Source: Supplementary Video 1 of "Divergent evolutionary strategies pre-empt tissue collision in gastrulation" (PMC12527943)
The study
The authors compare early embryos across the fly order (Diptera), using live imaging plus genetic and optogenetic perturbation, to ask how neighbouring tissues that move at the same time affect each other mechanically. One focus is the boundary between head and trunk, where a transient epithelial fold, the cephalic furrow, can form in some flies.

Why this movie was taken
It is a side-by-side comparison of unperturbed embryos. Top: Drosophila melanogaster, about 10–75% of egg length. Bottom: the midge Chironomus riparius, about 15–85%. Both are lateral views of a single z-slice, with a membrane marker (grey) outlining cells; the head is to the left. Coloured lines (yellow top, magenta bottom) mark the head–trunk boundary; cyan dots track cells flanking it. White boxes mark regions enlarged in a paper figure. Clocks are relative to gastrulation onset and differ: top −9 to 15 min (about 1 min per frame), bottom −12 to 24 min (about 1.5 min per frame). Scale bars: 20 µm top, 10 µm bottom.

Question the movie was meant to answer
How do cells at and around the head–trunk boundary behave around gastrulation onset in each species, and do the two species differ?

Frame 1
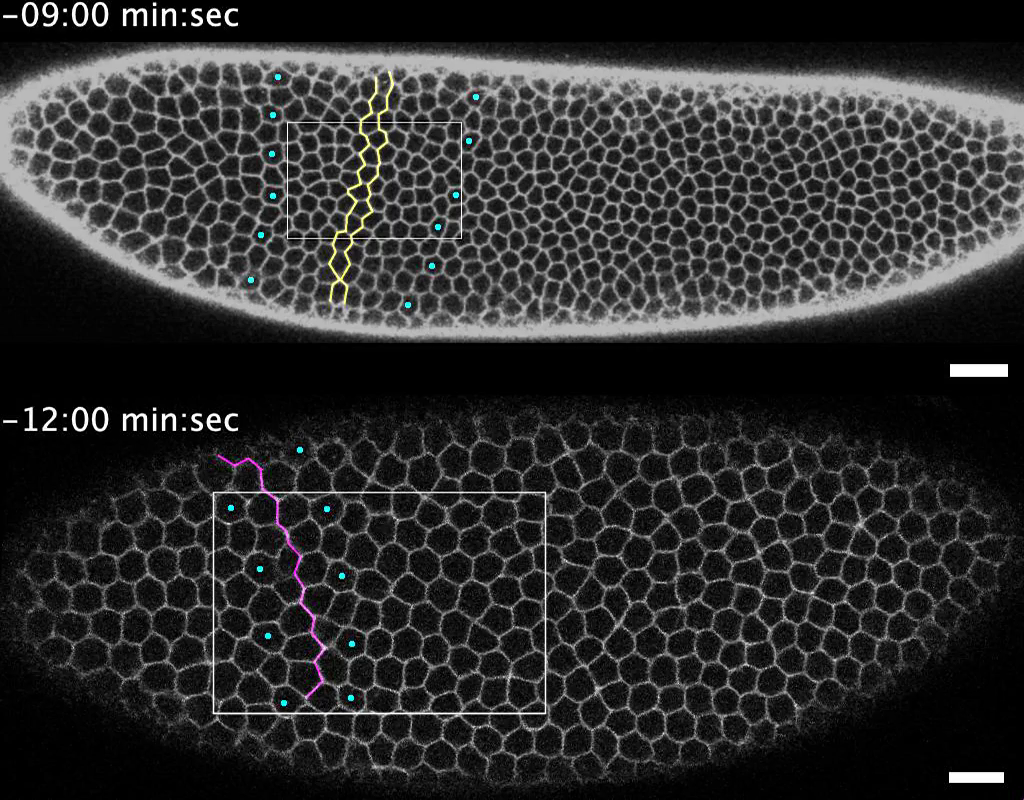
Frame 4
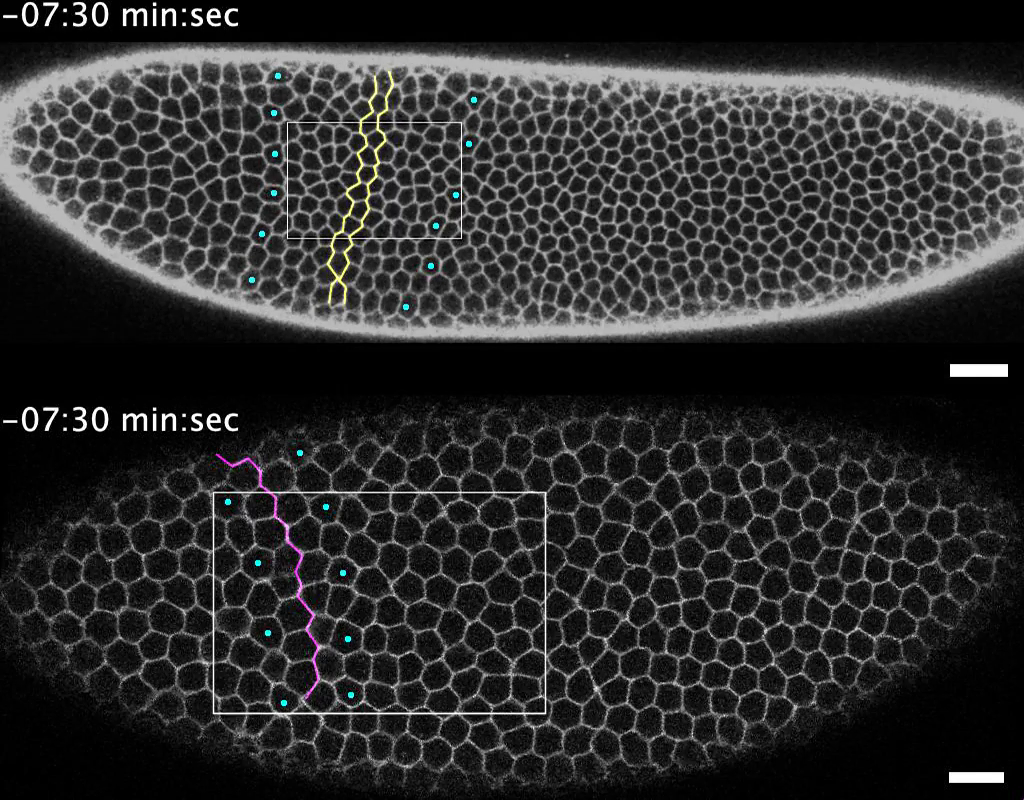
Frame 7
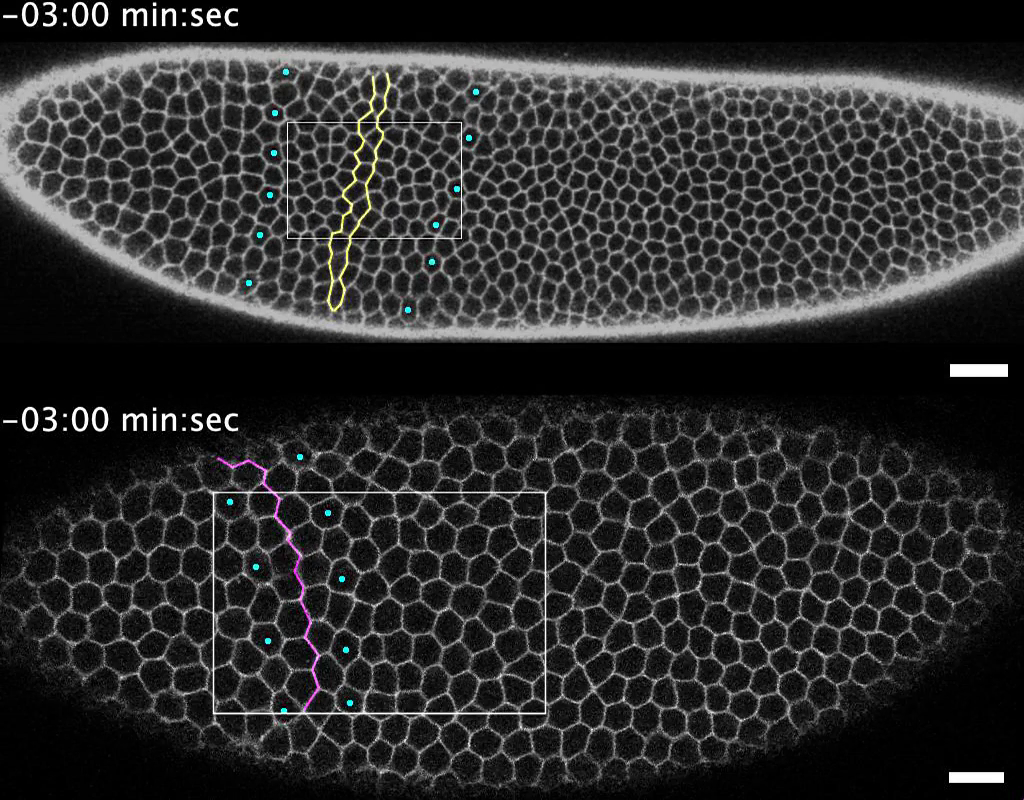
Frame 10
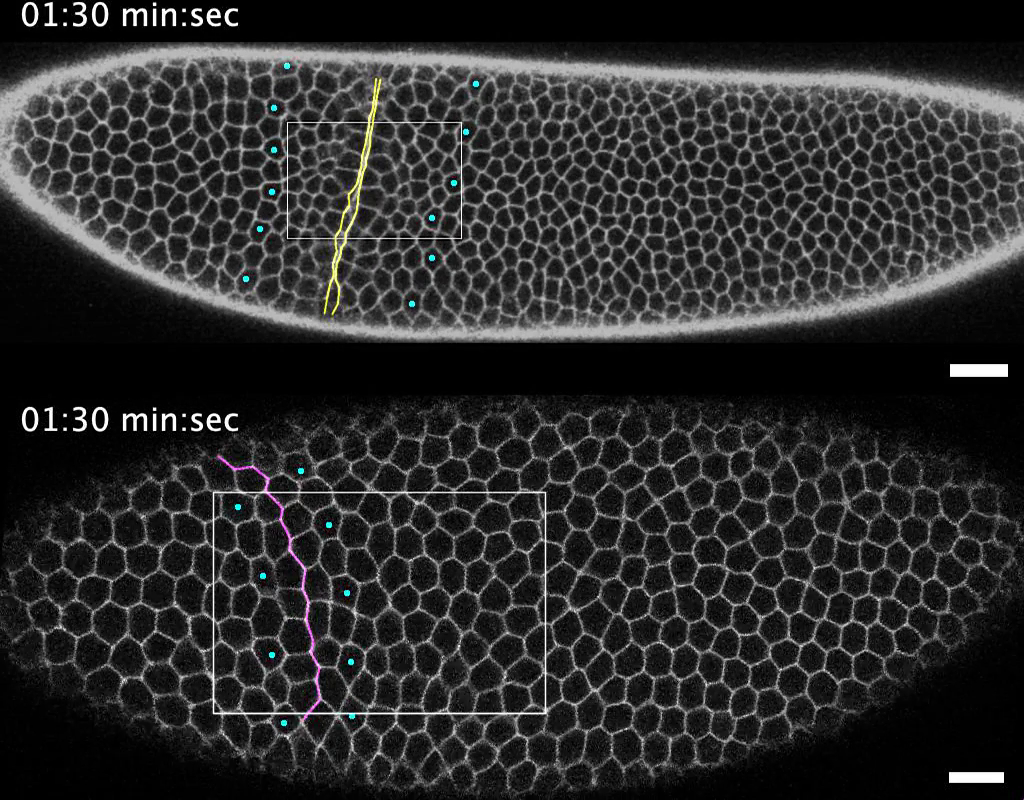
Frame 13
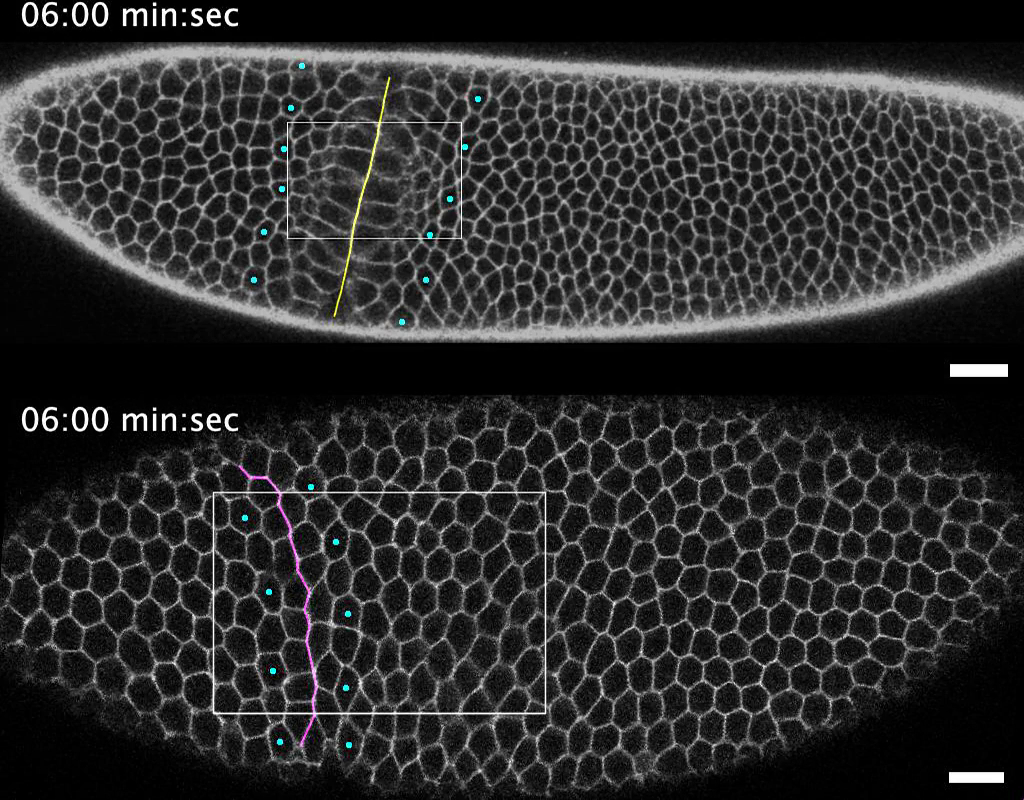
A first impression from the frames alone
The boundary rotates the same way in both species, dorsal end tailward, although only Drosophila folds it. In Drosophila the furrow line stays straight but roughly doubles its tilt: its dorsal end moves about 10–15 µm trunkward by 15:00 while its ventral end stays put or slips slightly headward. In Chironomus the line first leans headward dorsally with a hooked end, is near vertical by about 19:30, and leans slightly trunkward by 24:00. A shared rotation suggests a conserved torque on the boundary (dorsal head pushing tailward, ventrolateral trunk moving ventrally or headward) that is independent of folding. The notes treat the tilt separately in each species and do not connect them. Whole-embryo roll and surface curvature could contribute, and the origin of the torque is inference.

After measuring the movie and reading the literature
Head–trunk boundary rotates in fly and midge
As the embryo starts reshaping, the line between head and trunk swings its back-side end toward the tail in the fruit fly and midge embryos filmed here, most simply because head tissue flows backward while trunk tissue flows toward the belly; in single mutant fruit fly embryos it still happened without the fold or without head cell divisions, but its cause in the midge is untested.

What cannot be tested comes first: no midge perturbation exists, each mutant panel is one embryo, a single slice cannot be unrolled, and the two midge movies may show one embryo. Loss of trunk extension gave mixed results.

As gastrulation proceeds, the head-trunk line swings its dorsal end tailward in both embryos. In Drosophila it holds near 13° until 06:00, then reaches about 22° by 12-15 min: a 1.7-fold, delayed increase. In Chironomus it starts leaning the other way (-17°), is vertical near 18:00 and ends at +11°. Only the sense of rotation is shared.

The drawn midge line is treacherous: it slides ventrally, is cut short, and at fixed height its slope changes less. The authors' tracked cells are better evidence. All four dot rows, head and trunk in both species, turn the same way; in the midge by 28° (head) and 17° (trunk), from two dots each. Dorsal head cells move about 15 µm tailward while ventral ones stay or slip headward. Roll about the long axis cannot do that, and the posterior moves dorsally while mid-embryo tissue moves ventrally.

The mutant movies allow a partial test in Drosophila. At 34% egg length, 6 of 6 panels lacking the furrow rotate: btd RNAi 27°, btd+stg 15°, btd+khft 7°, eve1KO 13°, btdAX 11°, eveR13 13°. The last three reach only half of their control (26°), so the furrow may amplify rotation. Both stg panels rotate (24° and 15°; control 20°), so head mitosis is not required in Drosophila. In the midge half the change follows 15:00, when heads divide, so mitosis stays open there.

Trunk extension is less clear. At 34% the khft line gives -4° and btd+khft 7°, but at 27% both turn 13-14°, like control. By eye the khft furrow still tilts about 9-10°, against the flow measurement. A trunk-side contribution is suggested, not a requirement.

The simplest account is passive tilting by opposed flows. The source paper states them for Drosophila, posterior-wards in the head and ventral-wards in the trunk (Fig 2j), and anterior vortices were described earlier. It prints the midge line over time (ED Fig 3c) but remarks only on straightening. I found no text on the rotation.

So the observation stands. Independence from folding is supported as 'not required'. Dorsal pushing by mitosis is not required in Drosophila. 'Conserved torque' is untested. This is a new case of a known kind of flow.

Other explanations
1. Roll or a curved line sliding out of view. Contributes to the drawn midge angle. Against as sole cause: tracked-cell x-shifts from +82 to -11 px and dot rotations of 17-28°. Sole cause 0.07.
2. Head mitotic expansion pushing the dorsal end back. For: Drosophila rotation starts near mitotic rounding (about 7 min, ED Fig 9a); half the midge line change comes after 15:00, when divisions occur (from about 13 min); the head side still rotates in khft. Against: 2 of 2 stg panels rotate. Main driver in Drosophila 0.1; open in the midge.
3. The furrow itself turns the line. For: eve1KO, btdAX, eveR13 reach 11-13° against 26° in the same-movie control. Against: 6 of 6 CF-less panels and the midge rotate. Main driver 0.08; amplifier plausible.
4. A dedicated conserved torque at the boundary. Nothing requires it; rotation is spread over 27-42% EL. 0.03.
5. Mesoderm internalisation. khft line moves +35 px ventrally without rotating at 34% EL, so that motion alone is not enough there; no mesoderm mutant was available. 0.07.

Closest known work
Nearest: PMC12527943 (source, opened): the same movie and, for Drosophila, the same two flows; angle not analysed, midge rotation drawn in ED Fig 3c but unstated. Left as new: the measured boundary rotation, its shared sense in the midge, and its comparison across the fold, mitosis and GBE mutants.
PMC5843464, Streichan 2018 (passages opened): Drosophila GBE flow has four vortices, two anterior; same kind of rotational flow, one species, no boundary angle in the passages read.
PMC12527948, Vellutini 2025 companion (passages opened): measures angle and tortuosity of ectopic folds and compression; no boundary rotation in the passages read.
PMC9262390 (passages opened): mesoderm force reaches the dorsal head; different readout.
PMC4846315, PMC11081494, PMC5042651: not opened, abstracts or openings only.

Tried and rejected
Rigid roll as full explanation (rejected by x-shifts of dots and opposite DV motion of the posterior). PIV in Chironomus Video 1 as primary evidence (misses dots by up to 56 px; static box and lines bias it); late-epoch PIV there is noisy. PIV was not validated against tracked cells in the Drosophila mutant movies. The only check is by-eye furrow angle in Video 5: control 9->24->27°, stg 12->22->33°, khft 14->23->24°. This agrees with PIV for control and stg and DISAGREES for khft (-4° at 34% EL). Window-size check (half-windows 14 and 24 px, 34% EL, 15 min): control 13.5/18.1°, stg 19.4/19.6°, khft -2.9/-2.1°; ordering stable. eveR13 still rotates 9° at 50% EL and 17.5° at 42%, so rotation is not always peaked at the boundary. Whether Videos 1 and 9 show the same midge embryo was not resolved. A check failed (module error).

